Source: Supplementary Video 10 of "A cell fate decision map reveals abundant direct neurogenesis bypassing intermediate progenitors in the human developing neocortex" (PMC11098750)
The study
The authors film bRG cells in slices of human fetal frontal cortex (gestational weeks 14–18) and in cerebral organoids. They then fix and immunostain the same slices for SOX2 (radial glia), EOMES (intermediate progenitors) and NEUN (neurons), and match live to fixed cells to learn the fate of each daughter.

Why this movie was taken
It is one of two example movies cited for the fetal tissue division map, following a bRG cell. The slice (300 µm, no drug treatment described) was infected with a GFP retrovirus; grey signal is GFP filling infected cells, not a fate marker. Single panel, spinning disk, ×20 objective, maximum projection of an 80–100 µm stack. The printed clock runs 00:00 to 43:30, read as hours:minutes; about 15 min per frame, inferred from the frame count. Scale bar 20 µm. Exact fetal age, tissue orientation and which cell is the one of interest are not stated.

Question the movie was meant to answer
How do the shape and position of the labelled progenitor change over about two days, and how do it and any daughter cells behave?

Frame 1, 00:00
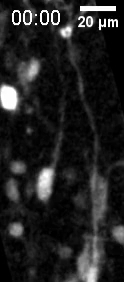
Basal radial glia are neural progenitors of the developing human cortex. They have left the ventricular surface but typically keep a long process toward the pia, which newborn neurons can use as a migration track. In other recordings, many of these cells move their soma rapidly along the process just before dividing (mitotic somal translocation), then produce progenitors or neurons. The retrovirus integrates only in cells that pass through mitosis, so GFP marks cycling progenitors and their recent progeny and fills their processes, without revealing fate. The movie asks how a progenitor changes shape and position over about two days, and how its daughters behave.

At the start, one strongly filled cell has an elongated soma, about 20 µm long, that tapers into a single thin process extending at least 40 µm. This is basal radial glia-like and suggests interphase, since a mitotic soma would normally be rounded. A neighbouring longer fibre passes a dim, elongated soma and reaches a brighter cell group; because depth is projected, which cell owns it is uncertain. The parallel fibres suggest a shared radial axis, but which end faces the pia is not given. Compact labelled cells nearby could be progenitors or young neurons. No division is evident yet.

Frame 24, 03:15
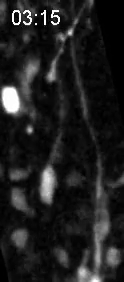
Nothing divides in these three hours. The brightly filled radial glia-like cell keeps its elongated soma and long process and barely moves, which fits continued interphase, not pre-mitotic translocation.

The most active structure is a neurite near the far end of that process. What began as a compact bright spot proves to be attached to a process from outside the field, and between about 01:15 and 03:15 it extends roughly 20–25 µm toward the somata, ending in a swollen tip. This is probably actin- and microtubule-driven growth, as in a growth cone or a migrating cell's leading process; its owner and identity are unknown.

The dim soma beside the long fibre shifts about 10 µm away from that region and becomes more compact. A fibre running along its edge weakly favours a cell travelling on another cell's process. However, nearby cells shift the same way, so tissue deformation may account for much of this movement.

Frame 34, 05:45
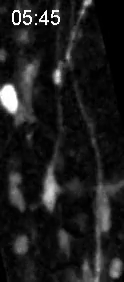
The radial glia-like progenitor is still in interphase: it does not round up, translocate or divide. Its soma becomes more spindle-shaped, tapering into the process, with a small lateral bulge at the end. Its slight shift away from the process is shared by some neighbours, so tissue drift could explain it. A faint fibre now lines up with the process beyond the neurite tip. If it is the same process, the cell reaches much farther than the 40 µm minimum noted earlier.

The neurite switches from advance to exploration. Its tip grows about 6 µm further by 04:30, bends sideways at 05:00, then pulls back into a compact swelling over the progenitor's process by 05:45. This fits a growth cone or leading process sampling its surroundings, probably through actin turnover; in projection, contact with the process is unproven.

The dim soma beside the long fibre elongates and moves back about 5 µm while nearby cells drift the opposite way. This favours some active movement along the fibre, more than the earlier note allowed.

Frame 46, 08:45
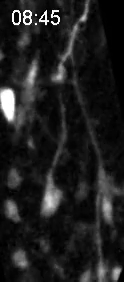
The radial glia-like progenitor remains in interphase. Its soma broadens from a spindle to a wedge but keeps its process and does not round up. The widening could reflect growth before division or simply a change in its attachments. It shifts only about 3 µm, as the intensely labelled neighbour also does, so translocation has not begun.

The neurite makes no net advance, yet its tip keeps remodelling. It sends a short side projection toward the long fibre around 06:45–07:45, spreads a thin veil on the opposite side at 08:15, then condenses into a hook pointing that way by 08:45. Such switching between finger-like and sheet-like protrusions suggests actin-driven probing by a paused growth cone. A migrating cell's leading process remains possible, although no soma has followed.

Across from the progenitor, a two-lobed profile resolves again into two separated cells. They were already two bodies at 03:15 and only merged in projection around 05:45–06:45, so this is two neighbours sliding past each other, not a division. The dim soma by the long fibre becomes slimmer and more compact but makes little net progress.

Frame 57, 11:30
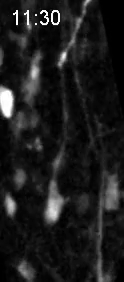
The neurite now loses real ground, after only a small recoil at 05:45. Its hooked tip stretches into a thin side projection by 09:45, which has collapsed by 10:00; the tip swings sideways once more at 10:30, then withdraws, leaving a small blunt end roughly 8–9 µm back by 11:30. Probably none of the sideways probes gained stable adhesion. The progenitor-aligned fibre stays in place as the tip withdraws, so the two are probably separate structures. That fibre now runs almost unbroken to the tip, strengthening the case for a longer progenitor process.

The progenitor does not divide or round up. Its soma narrows again, extends a short lateral spike, and its proximal process thickens from about 10:30. This could reflect cytoplasm or organelles entering the process. The soma shifts about 5 µm away from the process, but the small dim cells nearby have been creeping the same way since the start, so tissue stretching can explain this and translocation has not begun.

Beside the long fibre, the slim soma merges with a dim profile ahead of it, forming a broad, angular shape. Renewed movement or overlapping cells could explain this; no separated daughters are visible.

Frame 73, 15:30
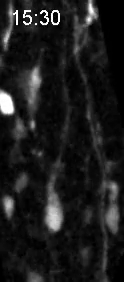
The wandering neurite abandons its path. Its tip turns sideways by 13:30, its shaft kinks almost at a right angle by 14:00, then the tip pulls back quickly, so by 15:30 only a short, frayed end remains beside the long fibre, about 20 µm behind its 11:30 position. Failed adhesion followed by cytoskeletal disassembly or contraction is likely. The fibre aligned with the progenitor remains after this retreat, confirming that it is not part of the neurite; the progenitor's process probably reaches over 60 µm.

The progenitor stays in interphase: its soma loses the lateral spike and becomes a smooth teardrop, shifting only a few micrometres. A small dim cell between it and the long fibre drifts at least as far in the same direction, so the tissue, not the progenitor, is probably moving.

Beside the long fibre, the angular profile resolves into a compact soma about 13 µm farther along, with a hooked extension behind it touching the fibre. This favours migration with a trailing process, though overlapping cells remain possible. Near the intensely labelled neighbour, another cell becomes bipolar, with processes at both ends, without clear travel. A new bright process enters the field after 14:45, its owner unseen.

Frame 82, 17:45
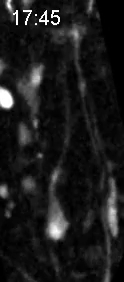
The clearest event is the abrupt collapse of a small neighbour beside the progenitor. It stays an intact oval, about 11 µm long or slightly shorter, until 17:15; by 17:30 two small fragments occupy its place and a small, rounded, bright body lies about 13 µm away at the edge of the view, drifting back by 17:45. Apoptotic fragmentation is most likely, since mitosis would give two similar daughters, though a soma jumping and leaving pieces of its process behind is possible.

The progenitor keeps its process and does not divide. Its soma turns from teardrop to cone, with GFP concentrated at the end away from the process, and shifts about 5 µm that way. The intensely labelled neighbour does not follow, but the small dim cell between the progenitor and the long fibre shifts almost as far, so local tissue stretching explains most of this. Since 00:00 such drift has carried the soma more than 20 µm away from its process end, making the process longer. From about 16:00–17:00 a faint thread is also visible beyond the opposite pole. It may be a second, thin process of this cell, as some primate basal radial glia have (PMC6710321), but a gap separates it from the soma. A swelling in the proximal process separates from the soma, perhaps cytoplasm or organelles in transit.

Beside the long fibre, the hooked cell straightens into a slim spindle after 17:30, as a migrating cell reorganising its trailing process might. Two bright processes retreat toward the field edge.

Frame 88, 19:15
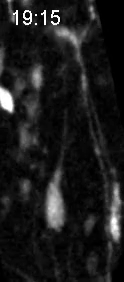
The progenitor reverses direction and begins moving toward its long process. From about 18:15, GFP spreads out of the end away from the process, and the cone becomes an evenly filled, elongated soma. After 18:45 the trailing end draws forward by about 7 µm, while the widest part advances roughly 8–10 µm. The small dim cell alongside, which had drifted with the progenitor until 18:00, now stays put, and the intensely labelled neighbour and the spindle-shaped cell by the long fibre do not share the shift, so this is active movement. Probably the nucleus and cytoplasm are entering the proximal process, whose swelling is now absorbed into the soma, with actomyosin contraction behind. This could be early mitotic translocation, but the cell has not rounded and the shift is still modest. The faint thread beyond its trailing pole stays behind.

The two fragments beside it are gone by about 18:15 and the small round body fades almost completely by 19:15, which fits clearance of an apoptotic cell, although leaving the imaged depth is possible.

The spindle-shaped cell creeps about 5 µm the opposite way as its GFP concentrates in its leading half. At the far end of the long fibre, a side arm brightens and another process reaches the same point, forming an apparent fork; contact is unproven.

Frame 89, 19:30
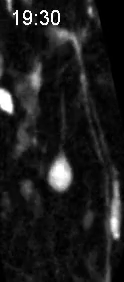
The progenitor makes its mitotic somal translocation, turning the slow shift seen since 18:15 into a jump. Within one 15-minute interval its trailing end advances roughly 20 µm along the long process and its centre about 17 µm, while the intensely labelled neighbour and the spindle-shaped cell hardly move, so tissue drift cannot explain it. In other work on human bRG cells, this movement depends on ROCK and non-muscle myosin II (PMC6710321); here contraction behind the nucleus probably drives the soma forward.

The cell rounds as it moves. Its elongated soma becomes a compact, brighter teardrop, probably because the same GFP-filled cytoplasm is gathered into a thicker body, and the swollen proximal process is absorbed. A thin process still extends ahead, so the cell keeps its bRG polarity. Rapid translocation plus rounding suggests mitotic entry, although GFP does not show chromosomes and no cleavage furrow is visible yet.

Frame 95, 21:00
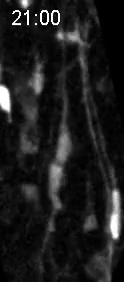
The progenitor completes mitosis, confirming that the jump at 19:30 was mitotic somal translocation. At 19:45 it is a bright sphere, a further 8 µm along its path, with its process too faint to see; since 18:45 its centre has advanced about 34 µm. By 20:00 two daughters lie in line along the former process axis, so the cleavage plane was roughly perpendicular to it. The process reappears on the same path, so it probably thinned as cytoplasm entered the soma rather than fully retracting.

The leading daughter inherits the process and tapers into it immediately, while its sister is still round. From 20:15 the sister also elongates, then extends an opposite-facing process that reaches some 35 µm by 21:00. Such fast lengthening could be new cytoskeletal growth or GFP refilling a thin remnant; the faint thread seen beyond that pole before the jump makes a remnant plausible. The two somata stay closely apposed. Thus both daughters quickly become polarised, but morphology and process inheritance alone do not reveal their fates.

Nearby, a small dim cell becomes triangular and sends a thin process parallel to the long fibre.

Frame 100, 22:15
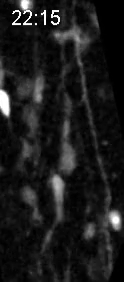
The two daughters begin to separate after division while each keeps its own direction of polarity. The process-inheriting daughter changes from a spindle to a cone, widest toward its sister. Its tapered rear still meets the sister at 22:00, then rounds off by 22:15, leaving a narrow gap. A residual cytokinetic bridge letting go could explain this. The sister makes a brief lateral bump at 21:45 and keeps its opposite process. Both shift slightly away from the fork, but neighbours drift the same way, so active migration is not established; nor does shape reveal fate.

The most dramatic change is in the bright, slim cell beside the long fibre. It constricts at 21:15, contracts into an irregular mass by 21:30, then shrinks to a small round body by 22:15. The fibre running parallel to the long fibre disappears, leaving isolated beads. This favours degeneration, probably apoptosis, though mitotic rounding with a thinned process is possible. The long fibre survives, so it probably belongs to another cell.

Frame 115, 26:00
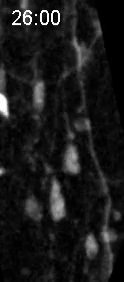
The sister daughter rebuilds its polarity instead of keeping the process it grew after division. Between 22:15 and 23:30 it gathers its cytoplasm into a rounded soma close to its sister, while the opposite-facing process thins and shows swellings. From 24:00 the cytoplasm pours back toward that process, and by 25:30–26:00 the cell is an elongated teardrop whose broad end leads away and whose tapered end faces its sister. It stays one cell, so the rounding was not another mitosis. Cortical contraction followed by renewed cytoplasmic flow, as in early migration, is likely.

The process-inheriting daughter hardly moves and keeps its process. At 25:15 a dim lobe appears over the base of that process, separates by 25:30 and lies against the long fibre by 26:00, leaving a more compact soma. A separate dim cell passing through the projection is likelier than shed cytoplasm. The pair thus behaves differently, which hints at asymmetry but does not show fate.

The round body beside the long fibre breaks into several dim pieces from 24:00 and largely fades, strengthening apoptosis over mitotic rounding. The bright fork junction slides along the long fibre toward the somata after 24:00, so it is probably a motile growth cone or cell rather than a fixed branch.

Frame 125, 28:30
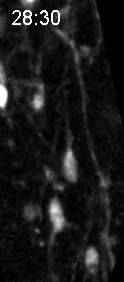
The sister daughter now strengthens its outward polarity. A faint process below its soma becomes continuous with it around 28:00, and by 28:30 it runs more than a soma length away. Cytoplasm refilling the earlier thinned process, new growth, or both would fit. The soma advances about 7 µm that way, but a dim neighbour drifts about 4 µm similarly, so only part of this is likely to be active migration.

At its other pole, the sister's tapered end narrows to a neck from 26:30. The neck does not lead to the process-inheriting daughter: it meets a beaded, oblique process that runs past that cell. Between 26:45 and 27:30 a thin arch also descends from the same junction toward a dim neighbour, so the oblique process could belong to either cell. By 28:30 it is visible only as separate swellings.

The process-inheriting daughter keeps its original process. Its blocky soma tapers into the process from 27:45 as GFP makes the fibre easier to follow. The daughters therefore polarise in opposite directions, but fate remains unknown.

At the fork, the motile structure broadens into a soma-like body with several arms, then separates from the long fibre after 27:15. By 28:30 only a small round profile remains, suggesting retraction, degeneration or a move out of depth. The fibre persists, so it is probably a separate structure.

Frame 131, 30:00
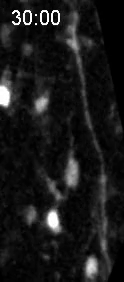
The sister daughter abandons its outward polarity for a second time. The process that had just become continuous with its soma shortens after 28:30 and is broken into faint beads by 29:15, while a brief side projection fades. The soma then contracts to roughly 70% of its length and brightens sharply by 29:30–29:45, staying compact through 30:00. Cortical contraction gathering GFP-filled cytoplasm is likely. Renewed migration-like remodelling, early apoptosis or mitotic rounding could each follow. Mitosis seems premature about ten hours after the last, and no fragments have yet appeared.

The process-inheriting daughter changes little, keeping its elongated soma and process, so the pair diverges further. The swellings beside it join up again into the oblique process running past both cells, whose owner is still unclear.

The long fibre's far end disappears by 29:15, then reappears straighter and thicker by 29:45. Retraction and regrowth that fast is possible, but movement in depth or an overlapping process is likelier.

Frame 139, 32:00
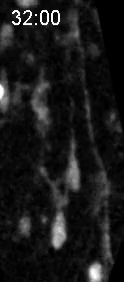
The sister daughter recovers from its contraction as a single, intact cell, so the compaction at 29:30 was shape remodelling rather than apoptosis or mitosis. Cytoplasm spills out beside the bright core at 30:15, the soma becomes angular and dimmer by 30:45, and by 32:00 it is a teardrop about 1.5 times its 30:00 length. Relaxing cortical tension would explain this. Its broad end advances away from the process-inheriting daughter, though shared drift accounts for some of the shift. A side projection at 31:45 has shrunk to an isolated spot by 32:00.

The sister's tapered end now meets a forked process, so the oblique process I described as running past both cells may belong to the sister. The process-inheriting daughter stays in place, tapering more smoothly into its process.

Near the intensely labelled neighbour, a compact cell becomes a long, curved profile with processes at both ends after 31:15, probably spreading, though overlap is possible. The long fibre briefly shows a parallel side branch, then dims.

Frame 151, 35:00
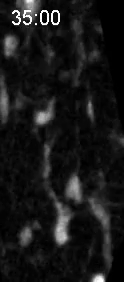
The sister daughter reorganises its polarity again, now facing the same way as the daughter that inherited the process. Its forked process resolves into one kinked fibre by 33:00, which passes its sibling and reaches about two soma lengths. As GFP fills the soma–fibre junction by 35:00, the fibre probably belongs to the sister, strengthening the 32:00 reading, although a fibre lying over the soma could look similar. The opposite pole still competes: it pushes out a tail by 33:30 that is withdrawn by 34:30, probably unstable cytoskeletal probing. The soma makes little net progress, and a bRG-like shape does not establish bRG fate.

The process-inheriting daughter shortens from a teardrop into a compact wedge, and its process thins to a faint thread that can still be followed from its tip.

Between this pair and the long fibre, a dim cell broadens, then elongates into a curved process lying along the fibre by 35:00, perhaps joining it as a migration track. The fibre's middle stretch drops out only at 35:00, leaving a short bright spindle, so its loss is unproven. Near the intensely labelled neighbour, the spread cell contracts into a compact body.

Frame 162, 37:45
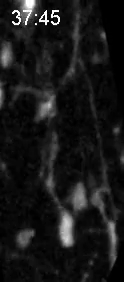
The sister daughter now holds one polarity, remaining continuous with the fibre that runs past its sibling through almost three hours while the opposite pole stays blunt. A short shoulder projects toward the sibling from 36:00 to 36:45, then thins to a strand that still seems to reach the sibling's base at 37:30–37:45, when the soma is a smooth rod and the proximal process has narrowed to a thread. Cytoplasm has probably drawn back into the soma. By 37:45 a fainter second strand runs beside the kinked fibre, so more than one process may share this path. The sister neither translocates nor divides, and its bRG-like shape still does not reveal fate. The process-inheriting daughter remains compact, with a thin process faintly traceable from its tip.

The long fibre becomes traceable again from 36:00 and is nearly continuous by 37:15, so its dropout at 35:00 was probably loss of detection rather than retraction. Beside it, the curved cell narrows in the middle after 36:45, leaving a hooked end against the fibre and a brighter far segment. Cytoplasm redistribution along a migrating cell is plausible, though overlapping cells could look similar.

Ahead of the sister's process, an angular cell gains a side arm and appears to meet a descending fibre around 37:15; contact is unproven.

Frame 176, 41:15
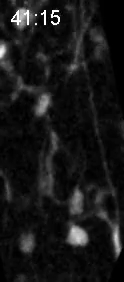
The sister daughter loses the polarity it had held for hours. Its rod-shaped soma shortens and widens into a teardrop by 38:15, as a swelling appears where its process joins. That connection breaks up by 39:00–39:30, leaving only a thin stub toward its sibling. The soma then puts out lateral points and a brief tail at 40:00, which are gone by 40:45, and it ends as a blunt wedge. Cortical contraction with unstable protrusions is likely. Mitosis is less so, since the cell stays compact for three hours without dividing.

The kinked fibre persists after the sister lets go of it. Its lower end curves toward the process-inheriting daughter's base, while the second strand beside it widens and points down toward a dim neighbour. Overlapping processes of different cells are therefore likely, and which of them the sister owned is unresolved. The process-inheriting daughter stays beside its sister with a sharper taper and a faint process above it.

The curved cell's hooked end reorganises into an arm reaching toward the pair, perhaps exploratory. Farther ahead, the descending fibre withdraws from the angular cell, which compacts; any contact there was transient.

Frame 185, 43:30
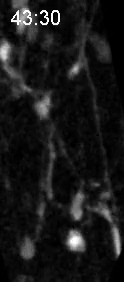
The process-inheriting daughter still shows a long process. From about 42:15 a thin thread rises obliquely from its tapered tip, and by 43:30 it reaches the upper part of the kinked fibre. The earlier process ran straighter, so a crossing fibre is possible, but this favours retained bRG-like polarity, though not a proven fate.

The sister, already compact, tightens slightly into a small, bright, nearly round soma. A point toward its sibling from 42:30 is gone by 43:30. Cortical tension is likely; mitotic entry cannot be excluded, but no second division is seen in either daughter.

The second strand beside the kinked fibre lengthens downward and reaches a dim, compact neighbour by 43:00, so that strand probably belongs to the neighbour. The kinked fibre itself still curves toward the process-inheriting daughter's base at 43:15, and this curve fades only at 43:30. Two processes therefore overlap here, and the owner of the kinked fibre stays unresolved between the sister and the neighbour.

The curved cell's arm spans to the process-inheriting daughter's base by 42:30, then tapers back by 43:30, probably transient probing. The descending fibre re-aligns with the angular cell, so the separation noted at 41:15 was temporary.

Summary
Basal radial glia divide away from the ventricle while using a long process to keep their polarity. Here the labelled, bRG-like progenitor spent its first 18 hours in interphase, remodelling its soma. Over that time the soma drifted about 23 µm away from its process end; nearby dim cells moved the same way, so tissue stretching probably explains most of this. From about 18:15 it reversed, and by 19:30 the soma had jumped roughly 17 µm along its process in 15 minutes while neighbours hardly moved. This was mitotic somal translocation, probably driven by actomyosin. The cell was spherical at 19:45, about 34 µm from its 18:45 position, and had become two daughters by 20:00, aligned along the process axis.

The leading daughter inherited the process, then changed comparatively little and kept a thin process that was usually traceable. The sister grew an opposite-facing process reaching about 35 µm by 21:00, but withdrew it, rounded and repolarised repeatedly (notably 22:15–26:00 and 28:30–32:00). From 32:00 to about 38:00 it was continuous with a kinked fibre running past its sibling, then lost that connection and ended compact and bright at 43:30. Other processes overlap that fibre, so its owner is unresolved. Neither daughter visibly divided again. Around them, processes advanced, probed and retracted, cells probably migrated along fibres, and two cells probably died.

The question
The movie answers this partly. It is clear on the progenitor's behaviour: a long interphase with its process retained (00:00 and 15:30), a rapid jump at 19:30, rounding at 19:45 and two daughters by 20:00. It also shows that the daughters behave differently: both were polarised at 21:00, but one held its process direction while the other kept reshaping (32:00, 43:30). Neither daughter migrated independently over a long distance: between 22:15 and 43:30 both shifted about 25–30 µm away from the process end, as a dim neighbour did, and they ended roughly 20 µm apart, much as they began. Fate is not answered: GFP only fills cells, so SOX2, EOMES and NEUN staining is needed. The sister's final rounding at 43:30 could precede mitosis, but the recording ends there.

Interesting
First, the daughters differ in polarity stability. Process inheritance may stabilise one daughter, while its sister searches for an axis. The difference is clear, its cause a guess, and one pair cannot separate it from chance, although the study's other fetal division movie also shows a long process persisting on the leading side of a pair while the pair reshapes. Many pairs with matched fate staining, plus laser cutting of the inherited process, would test it.

Second, the progenitor began moving toward its process from 18:15, about an hour before jumping. A dim cell that had drifted with it stayed put, so the start of this movement is active, whereas the earlier drift was mostly shared. This could be a preparatory phase linked to G2. I am fairly sure of the early start, but not of its cause. Nuclear, cell-cycle and myosin reporters would test it, with ROCK inhibition to see which step fails.

Third, a neighbour fragmented at 17:30, and a cell beside the long fibre collapsed from 21:15 and broke up from 24:00. Apoptosis is likely, but natural turnover, viral toxicity and slice stress are indistinguishable. A live caspase reporter, and cleaved caspase-3 staining of uninfected and freshly fixed tissue, would help.

